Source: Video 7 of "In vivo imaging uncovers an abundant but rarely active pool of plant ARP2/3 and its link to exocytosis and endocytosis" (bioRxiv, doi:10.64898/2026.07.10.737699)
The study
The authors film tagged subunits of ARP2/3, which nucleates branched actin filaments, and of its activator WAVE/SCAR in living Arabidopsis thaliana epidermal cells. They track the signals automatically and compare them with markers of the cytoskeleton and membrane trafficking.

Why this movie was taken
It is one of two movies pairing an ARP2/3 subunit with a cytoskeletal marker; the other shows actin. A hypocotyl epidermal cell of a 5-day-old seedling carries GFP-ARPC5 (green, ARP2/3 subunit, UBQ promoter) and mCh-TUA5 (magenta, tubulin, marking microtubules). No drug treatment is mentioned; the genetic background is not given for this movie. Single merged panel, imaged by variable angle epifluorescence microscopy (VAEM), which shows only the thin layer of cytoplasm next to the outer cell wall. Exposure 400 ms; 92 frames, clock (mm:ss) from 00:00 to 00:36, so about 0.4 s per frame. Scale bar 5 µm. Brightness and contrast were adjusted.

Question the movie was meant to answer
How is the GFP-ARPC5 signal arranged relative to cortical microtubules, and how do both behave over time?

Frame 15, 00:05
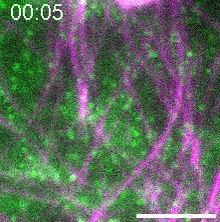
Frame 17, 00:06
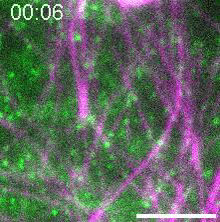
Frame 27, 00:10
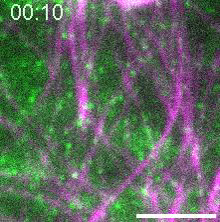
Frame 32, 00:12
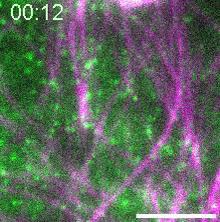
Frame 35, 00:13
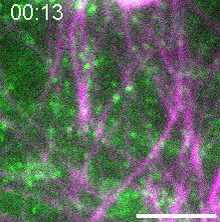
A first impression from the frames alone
A third ARPC5 site, at a stable non-fibrous tubulin patch, is reused in almost the same position. In the close-ups an ARPC5 spot overlapping tubulin recurs within about half a micrometre of this patch at 00:05-00:06, 00:10 and 00:15-00:17. It then appears in almost exactly the same position in the sampled frames at 00:20, 00:21, 00:22, 00:24 and 00:28. Note 10 mentions one visit, but the notes do not treat it as a recurring site. The patch is diffuse rather than a clean track, and looks at least as bright late in the movie as early. Inference: this may be a fixed cortical anchor where several microtubules meet, such as an ER-plasma membrane contact site or a microtubule nucleation site. In other plant work, ER-plasma membrane contact sites associate with both actin and microtubules. Chance is not excluded, because this site was not compared with shuffled positions and lies near a region rich in ARPC5.

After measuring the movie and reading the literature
One long-stay ARP2/3 spot, briefly seen again
In one cell, a single spot of an actin-branching protein sat almost still for about five seconds on a microtubule-rich patch, vanished, and showed again at the same point; the earlier "visits" were scattered nearby spots that chance would give.

What cannot be tested comes first. There is one microtubule movie, no ER or nucleation marker and no drug movie, so no cause can be assigned. What follows is one site in one cell.

ARPC5, a subunit of the actin-nucleating ARP2/3 complex, forms crowded, short-lived spots at the plant cell cortex. The first reader proposed that one tubulin-rich patch is visited repeatedly between 5 and 28 s, as if an anchor lay there.

The late half is real. A green spot occupies the same point in 12 of 13 frames 52-64, scattering by about 20-30 nm, goes out in 65-68, and returns in 69-71 within about a pixel. Green contrast is +57, -9, +60, while tubulin changes little. Its width matches other foci and the microtubules do not drift.

The early half does not hold. Before frame 52 only two detections fall within two pixels, where 1.7 are expected. The early spots are scattered over about half a micrometre, a tolerance at which 23% of random positions are visited as often. Sampled stills joined background foci to one later, long-lived spot.

The late spot is unusual but not unique. It beats all 120 locally jittered simulations, though it was chosen after viewing. Against that, 1.6% of the field is occupied as much, it is 26th among occupancy peaks, and 9.4% of equally tubulin-bright pixels match it. It was the stillest of 66 long tracks; another almost as still lay over weak tubulin.

The simplest account is one long-lived focus with a dropout or a second arrival. The paper's dwell times average 1.09 s but reach 42 s, so 5 s is within the known tail. The paper reports ARPC5 on microtubules above its rotated control. It finds no significant ER overlap, which weighs against an ER contact without excluding it.

I also asked whether foci in general return more often to tubulin-rich points. They did in this cell, 13 of 61 tracks against 72 of 744, and without this site. But at the strictest detection threshold the counts were 4 of 33 against 22 of 292, and the second half of the movie showed no significant link. Tubulin leakage into green remains possible. Return above a local null occurred in four of four other movies without tubulin, where particle flicker could produce it, and showed no link to actin in the one actin movie. This is a weak lead, not a finding. Unprocessed two-channel recordings of several cells, with and without oryzalin, would decide.

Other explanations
1. Microtubule-rich cortex is re-used by successive foci. The decisive test cannot be run: there is no second tubulin movie and no oryzalin movie. For: 13 of 61 tracks at tubulin >=160 are revisited, 72 of 744 elsewhere (Fisher p 0.008), map correlation 0.10, p 0.0015; removing this site leaves it. Against: at the strictest detection threshold 4 of 33 vs 22 of 292 (top 5% tubulin, p 0.32; correlation still p 0.026); present in the first half only (p 0.002; second half p 0.15), the half without this site's late events; not graded with tubulin after median subtraction (0.068, 0.125, 0.11, 0.246). The Fisher tests treat clustered tracks as independent, and time-averaged green follows tubulin (r 0.36), so leakage is not excluded. About 0.1 here.
2. ER-plasma membrane contact. For: NET3C/VAP27 contacts join actin and microtubules; AtEH/Pan1 links VAP27 contacts to ARP2/3 in autophagy. Against: no significant ARPC5-ER overlap (Fig. 3i). Untested: no marker here. About 0.04.
3. Microtubule nucleation site. For: several microtubules converge. Untested: no marker; microtubule births not scored. About 0.03.
4. Hot pixel or bleed-through at this site. Against: focus-like width, full disappearance. About 0.03.

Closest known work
Nearest is the source preprint (opened): same marker, long-dwelling foci and microtubule overlap; it differs in not testing, in the passages read, return to the same point. Next, PMC3709099 (opened): fixed pavement cells, ARP2/3-microtubule PCC 0.54 above all randomized values; no dynamics. PMC12127668 (opened, review): NET3C/VAP27 contacts join ER, actin and microtubules. PMC6853982 (opened, passages): AtEH/Pan1 and VAP27 at contact sites, ARP2/3 recruited to autophagosomes when autophagy is induced; no recurring cortical site in the passages read. PMC8211667 (abstract only): microtubule nucleation sites recruit katanin. Left as new: one example of reappearance at one point, with cause unknown.

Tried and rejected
Recurring site from 00:05 (early count equals chance). Unusual number of visits (12% of positions match). Hot pixel (focus-like width). Static bleed-through at the site (survives median subtraction; dips to -9). Drift (0.1 px or less). Permanently visible particle (absent in 65-68). Uniform per-frame shuffling as sole null (ignores persistence). Tubulin-dependent return as a firm finding (not robust to threshold or to half of movie). Actin-dependent return in S6 (none).

